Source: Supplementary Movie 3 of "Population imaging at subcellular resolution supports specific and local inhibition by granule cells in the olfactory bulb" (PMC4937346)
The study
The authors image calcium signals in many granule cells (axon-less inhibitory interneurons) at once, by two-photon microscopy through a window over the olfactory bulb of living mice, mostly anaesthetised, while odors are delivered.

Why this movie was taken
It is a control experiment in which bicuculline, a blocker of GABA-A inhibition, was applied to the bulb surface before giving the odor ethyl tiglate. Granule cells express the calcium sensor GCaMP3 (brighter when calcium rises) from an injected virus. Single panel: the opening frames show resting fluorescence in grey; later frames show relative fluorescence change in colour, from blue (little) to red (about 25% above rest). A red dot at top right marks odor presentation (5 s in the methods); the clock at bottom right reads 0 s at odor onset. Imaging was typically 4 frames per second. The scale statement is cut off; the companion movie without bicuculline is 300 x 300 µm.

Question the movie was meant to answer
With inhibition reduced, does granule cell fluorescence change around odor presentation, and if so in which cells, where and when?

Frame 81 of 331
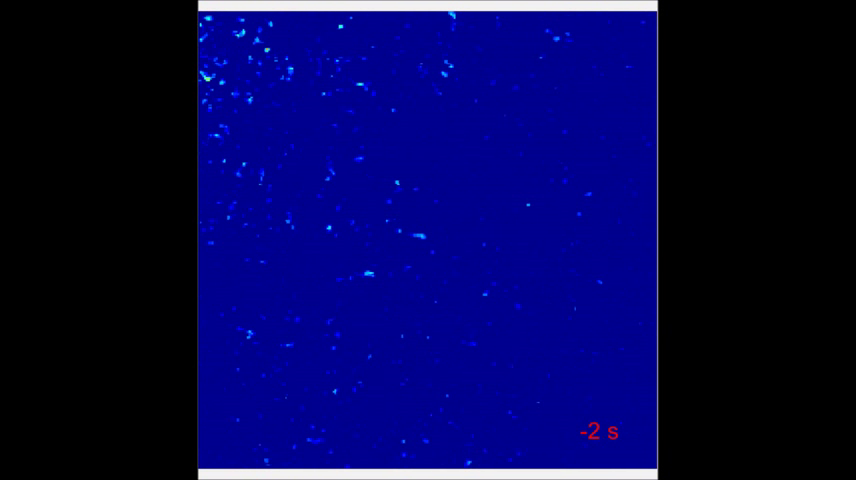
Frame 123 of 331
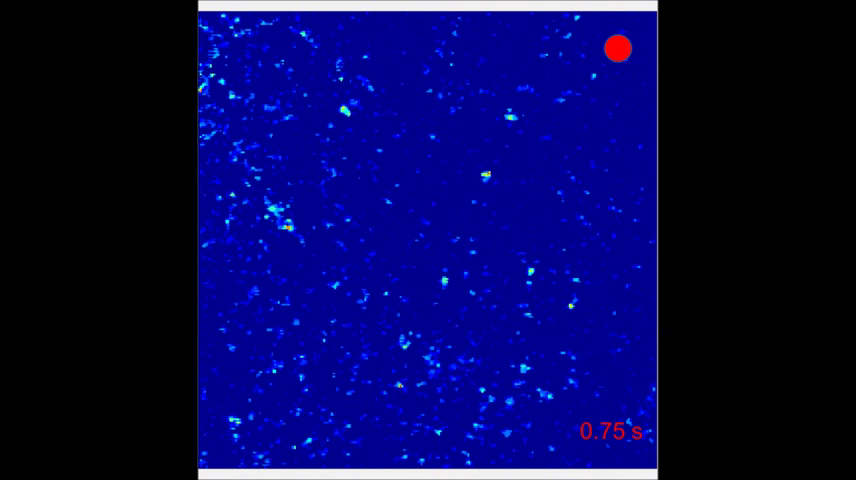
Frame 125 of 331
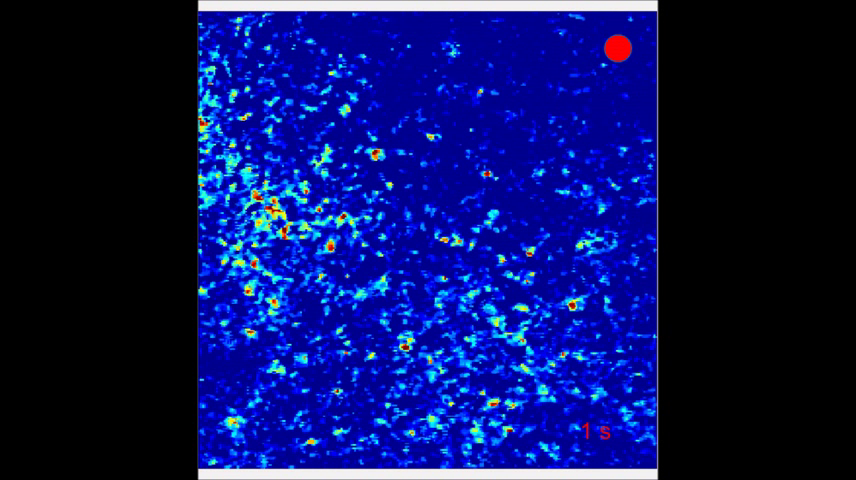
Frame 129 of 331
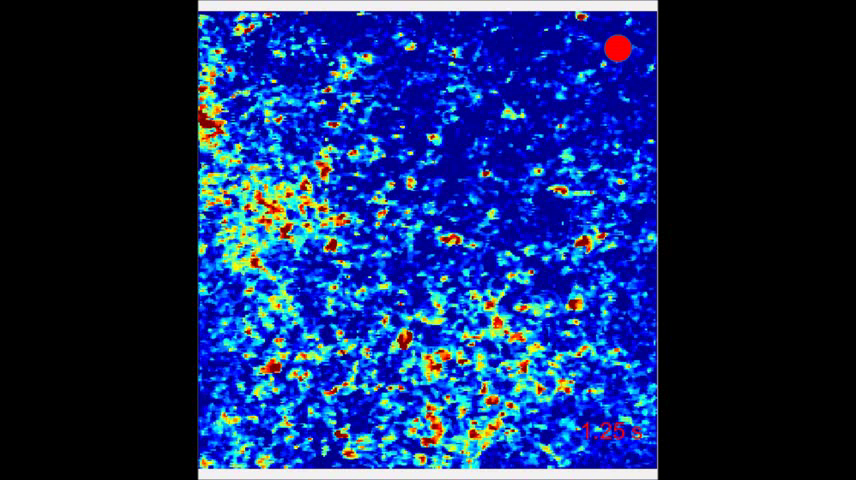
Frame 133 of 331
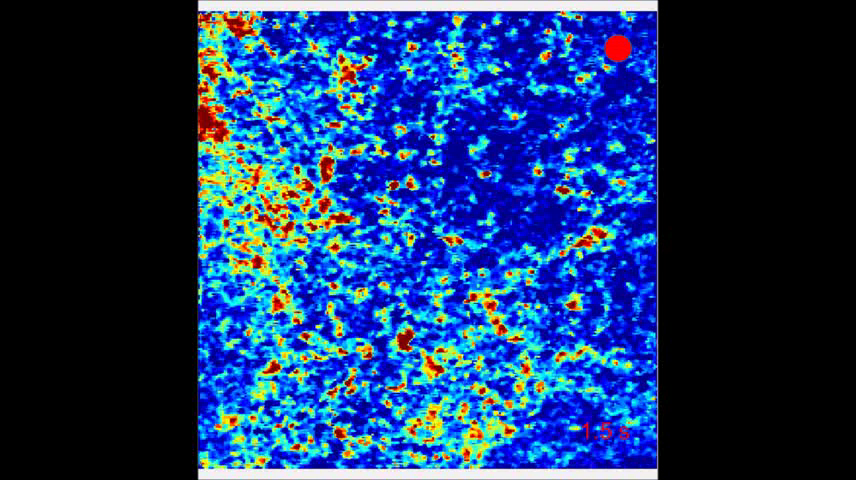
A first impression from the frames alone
The longest-lasting soma after odor also brightened twice before odor. The sheets show a soma-sized rise over this cell at -4.25 s (frame 48) and again at -3.75 s (frame 57). It is raised from 1 s and still strong at 14.8 s, when most cells are near rest. The earlier notes treated its late signal mainly as a prolonged odor response and did not link it to these pre-odor events. My inference is that this may be a spontaneously or persistently active cell that the odor drives into a longer active state, or that it simply returns to its own ongoing activity. It is known from other work that granule cells and some deep short-axon cells can keep firing after strong excitation. The main rival is that bright somata give false changes whenever tissue moves, and this cell is bright at rest.

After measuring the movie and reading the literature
Lasting cell glow real; earlier flickers uncertain
One nerve cell in a mouse smell centre really does stay bright about ten seconds after an odor ends, but its faint flickers before the odor are hard to tell from a small tissue shift, and one trial cannot show that the two belong together.

The cell is a compact, high-contrast soma in a bicuculline-treated olfactory bulb. The first reader proposed that flickers before odor and a very long glow after it mark one spontaneously or persistently active neuron. Raw traces, the inert red channel and repeat trials are not available, so the decisive test cannot be run; what follows rests on one clipped colour trial.

The long glow is real. The soma core stays at 0.84 to 0.62 of the display range to 14.5 s, while 26 neighbours fall from 0.64 to 0.12. It is one of 6 of 324 somata with a late core above 0.4. Its late pattern fits uniform brightening much better than a sideways shift (R2 0.66-0.89 against 0.13-0.35), and 13 of the 20 highest-contrast somata are below 0.2 late, against a common focus change.

The flickers occupy three data frames, -4.5, -4.25 and -3.75 s, low on the soma. Other bright somata do the same: 42 of 55, 31 of 39 and 30 of 38 lit ones are lit below centre, a bias absent in Movie 2. A one-pixel downward shift explains 0.52, 0.43 and 0.27 of the target pattern and upward shifts explain nothing. That favours tissue motion. Three results go the other way. A strict shift model failed in all three frames, whereas 2.5-5% brightening fitted. Brightening beat shift at -3.75 s. The core reaches 0.26 there, against 0.04 simulated; 1 of 100 comparison somata exceeded 0.2. I put motion and noise as the main cause at about 0.65, and leave -3.75 s undecided.

The link is also undecided. Two of 6 late cells, against 2 of 94 others, had repeated pre-odor frames (p=0.017), but both are among the four highest-contrast somata, and in the top 20 it is 2 of 4 against 1 of 16 (p=0.088). With brightness and contrast held constant the rank correlation is 0.10, and 0.02 in the drug-free movie, where late cells show no excess (2 of 3 against 49 of 98).

Persistence is already in the source paper: sustained responses are stated in the text and plotted in Figs 1B and 2B and, under bicuculline, in Supp Fig. S2C. Fig. 4D shows only group averages. The Methods read describe no registration. Spiking, slow calcium clearance and cell type remain untested. Interest is low.

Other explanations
A. Spontaneously or persistently active cell that odor drives into a longer active state (first reader). For: 2 of 6 late cells v 2 of 94 others among the 100 highest-contrast somata had two or more pre-odor frames above 0.1 (Fisher p=0.017); uniform brightening wins at -3.75 s. Against: contrast-matched it weakens (top 20: 2 of 4 v 1 of 16, p=0.088; top 10: 2 of 3 v 1 of 7, p=0.18); the two late cells concerned rank 1 and 4 in contrast; partial rank correlation with brightness and contrast held constant is 0.10, and 0.02 in Movie 2; no repeat in Movie 2. Four of six late cells lack repeated pre-odor events. Probability 0.2.
B. The late signal is also motion. For: lit pixels sit to the left late (dx -1.5 to -2.6 px) and shift and brightening fit about equally in other somata (shift better in 30 of 65, 26 of 52, 25 of 48). Against: in the target brightening wins in every late frame tested. Probability 0.04.
C. Deep short-axon cell or other special type with intrinsic persistent firing: cell type and spikes absent. Probability about 0.1; overlaps with A and with the main account.
D. Persistence needs bicuculline: against, persistent cells occur without it in Movie 2 and Fig. 1B. Drug effect on duration not testable.
E. Slow calcium clearance in this cell: not excluded; the display cap hides decay above about 25%.

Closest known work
Nearest, opened: PMC4937346 (the source): same sustained granule-cell responses with and without bicuculline. What would be left as new is only the link between pre-odor events and persistence, which is not established. PMC7873091 (opened by keyword): sparse spontaneous granule-cell spiking and low odor excitability under anesthesia, higher awake; cites Egger 2008 on long-lasting depolarizations, not opened. PMC9518861 (opened by keyword): movement makes fluorescence changes unrelated to activity; different preparation. PMC13066794 (opened by keyword): odor-specific post-odor activity in mitral/tufted dendrites, awake; different cells and OFF responses. PMC5840260: abstract only. No paper on persistent firing of Blanes cells was retrieved.

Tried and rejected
My first draft called the pre-odor signal mostly artefact at 0.85; the checks in checks lowered this to 0.65 and I no longer label the whole finding an artefact. The draft also said no comparable event followed from -3.5 s to odor onset: the target core reaches only 0.09, but 5 of 100 comparison somata exceed 0.2 then. Raw correlation of pre-odor maximum with late signal (rho 0.51) fell to 0.10 with brightness and contrast held constant. Same-cell matching in Movie 2 rejected: field correlation 0.33, registration shift -111 px. Movie 2 has more pre-odor events (50 of 100 top somata with core >0.2 from -3.5 to 0 s) without common direction; noise or spontaneous activity, unresolved. Two scripts failed on syntax and gave no data.

